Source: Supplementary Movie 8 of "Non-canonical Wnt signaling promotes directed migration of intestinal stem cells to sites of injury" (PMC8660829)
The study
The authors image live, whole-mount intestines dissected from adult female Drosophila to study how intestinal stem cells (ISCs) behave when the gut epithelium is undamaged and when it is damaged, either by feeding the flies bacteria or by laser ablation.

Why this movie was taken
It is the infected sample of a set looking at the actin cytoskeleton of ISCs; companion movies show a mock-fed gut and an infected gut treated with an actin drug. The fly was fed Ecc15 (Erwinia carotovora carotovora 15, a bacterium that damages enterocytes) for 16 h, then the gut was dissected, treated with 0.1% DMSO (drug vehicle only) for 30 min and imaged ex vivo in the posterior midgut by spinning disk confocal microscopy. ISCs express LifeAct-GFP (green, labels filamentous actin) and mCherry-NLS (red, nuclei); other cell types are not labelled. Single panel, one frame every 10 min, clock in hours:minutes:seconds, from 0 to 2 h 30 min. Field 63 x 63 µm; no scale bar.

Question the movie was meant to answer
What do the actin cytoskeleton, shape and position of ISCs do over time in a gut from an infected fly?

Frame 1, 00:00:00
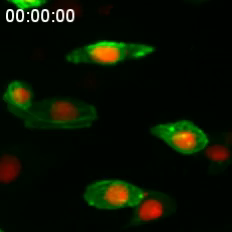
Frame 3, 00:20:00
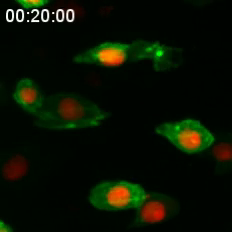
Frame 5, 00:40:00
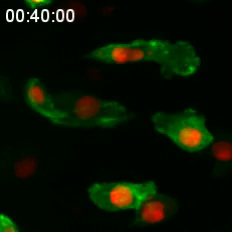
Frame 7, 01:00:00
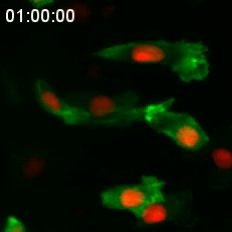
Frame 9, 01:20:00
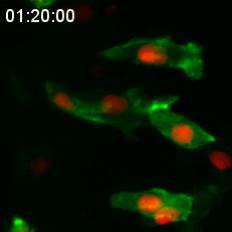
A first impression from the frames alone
Labelled cells converge from opposite sides on one unlabelled region, perhaps a site of enterocyte loss. Seen: the crescent, broad and uppermost cells move one way while the pointed cell and its follower move the other; uppermost and pointed nuclei close from about 31 to 15 µm and broad and pointed from about 33 to 13 µm. By 2:00-2:30 the uppermost, broad and pointed cells partly border a shrinking dark space. Faint reference nuclei also approach each other, but less. Known: damaged enterocytes can be shed from the epithelium and neighbours fill the space. Inference: a shrinking or extruding enterocyte could create a tissue sink that explains passive compaction, with ISCs also crawling toward it. This differs from simple attraction between ISCs. The enterocytes are unlabelled, so the sink is hypothetical.

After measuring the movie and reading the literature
Stem cells close up, but no sink shown
In one infected fly gut, labelled cells from opposite sides draw together and cover the space between them, but nothing in the movie shows that they are closing on a dying cell.

The proposal needs two tests that cannot be run here: whether an enterocyte in the space shrinks or leaves, since enterocytes are unlabelled, and whether my convergence measure detects a known sink, since it found no net approach to the laser wound in Movie 6 by 2 h 50. The sink is therefore unproven, and its absence is unproven too.

What is seen is real. In this one field the uppermost and pointed nuclei go from 31.6 to 14.7 µm apart and the broad and pointed from 34.1 to 13.2 µm. Three of three named left-side cells move right by 15-18 µm; two of two on the right move left by 3 and 8 µm, mainly later. Motion is largely along one image axis (-0.35 against -0.07), whereas loss of a single cell might be expected to draw neighbours from all round.

The unlabelled area between the three nuclei falls from 241 to 19 µm². Nuclei approach, and lamellae also spread over the space, as total labelled area rises from 704 to about 850 µm². No closed hole lasts, and one faint nucleus persists in the gap that remains.

Is it carrying or crawling? Four of four faint nuclei move right by amounts that fall with position (slope -0.31), as a shortening tissue would give. I first took this to mean that the pointed pair was merely carried. Splitting the movie in time went against that: when the pair moves left most, the slope is only -0.05 and the pair exceeds it by 2.5 and 7.2 µm; if the faint nuclei show only a shift, motion is opposed throughout. None of the five faint nuclei lies on the right half. The best reading is active migration from both sides, ending in contact between stem cells, on some tissue deformation. The cause is untested.

It repeats in 0 of 5 movies; strain was measurable in four. The other infected gut's cluster splits, and the mock gut and infected enteroblasts barely deform.

The source paper shows this field in Supplementary Fig. 3A, following only the uppermost cell. It reports migration toward laser wounds (Supplementary Fig. 2), says Ecc15 damage is unsuited to testing direction, and allows that movement may be stochastic. Enterocyte loss and gut shortening after Ecc15 are known, as is ring closure over 4-6 h in extrusion. What would be new is homing on one lost enterocyte; this movie gives it no direct support.

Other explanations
1. Mainly one-directional tissue shortening carrying the cells: 20%. For: 4 of 4 faint nuclei fit slope -0.31 (-0.34 without the left one), close to -0.35 for all 9 fitted nuclei, which include two of the faint ones; Ecc15 shortens the gut. Against: slope drops to -0.05 when the right-hand pair moves most; no reference nucleus on the right; 5 of 7 cells far exceed it.
2. Local enterocyte loss as a sink, as proposed: 12%. For: Ecc15 causes enterocyte delamination; extrusion rings take 4-6 h to close, so a partial event fits. Against: motion mostly along x; no lasting closed border; a faint nucleus persists in the upper gap; the bottom pair nears the upper gap by only 1.3 and 1.7 µm. Enterocytes and their actin are unlabelled: not excluded.
3. Focus, tilt or projection change: 5%. For: left faint nucleus dims 94 to 24. Against: bright nuclei stay sharp and cells change contacts.
Remaining 8%: chance or other causes. Chance meeting of undirected movers is also possible within the leading explanation: Movie 2's cluster splits.

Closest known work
Nearest: PMC8660829 (opened, source): ISCs extend toward and accumulate at ~30 µm laser wounds. Same: directed ISC migration to damage. Left as new: only a possible single-cell, unablated target, which this movie does not show.
PMC3022776 (opened by passages): Ecc15 causes enterocyte delamination, loss of about half the gut cells by 8 h, 40% shortening. Differs: whole-gut measurements; gut axis in this movie unknown.
PMC6277200 (opened by passages): homeostatic enterocyte extrusion; neighbours form a rosette as a basal ring closes over 4-6 h. No such ring is visible here, but junctions are unlabelled.
PMC9578704 (opened by passages): damaged explants with enterocyte loss, motile progenitors and tissue rearrangement; no single-cell homing test in the passages read.
PMC13578246 (opened by passages): ISCs sense dying enterocytes through Draper; passages read concern proliferation and clearance, not migration.

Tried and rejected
My first claim, that in tissue coordinates most cells move one way and the pointed pair is passive, was withdrawn after the time-window test. Bottom-pair centroids merged; refitted with two components. Clock mask froze the top-left nucleus; re-measured at +18 px, possibly clipped by the clock. Translational drift rejected by pairwise distances. Closed hole sought at 4 thresholds, none lasting. Movie 6 failed as a positive control: nearest cells -0.9, +10.4, -1.9, -3.3 µm, wound hand-read, identity swaps possible. Movie 9 not opened (five-movie limit).

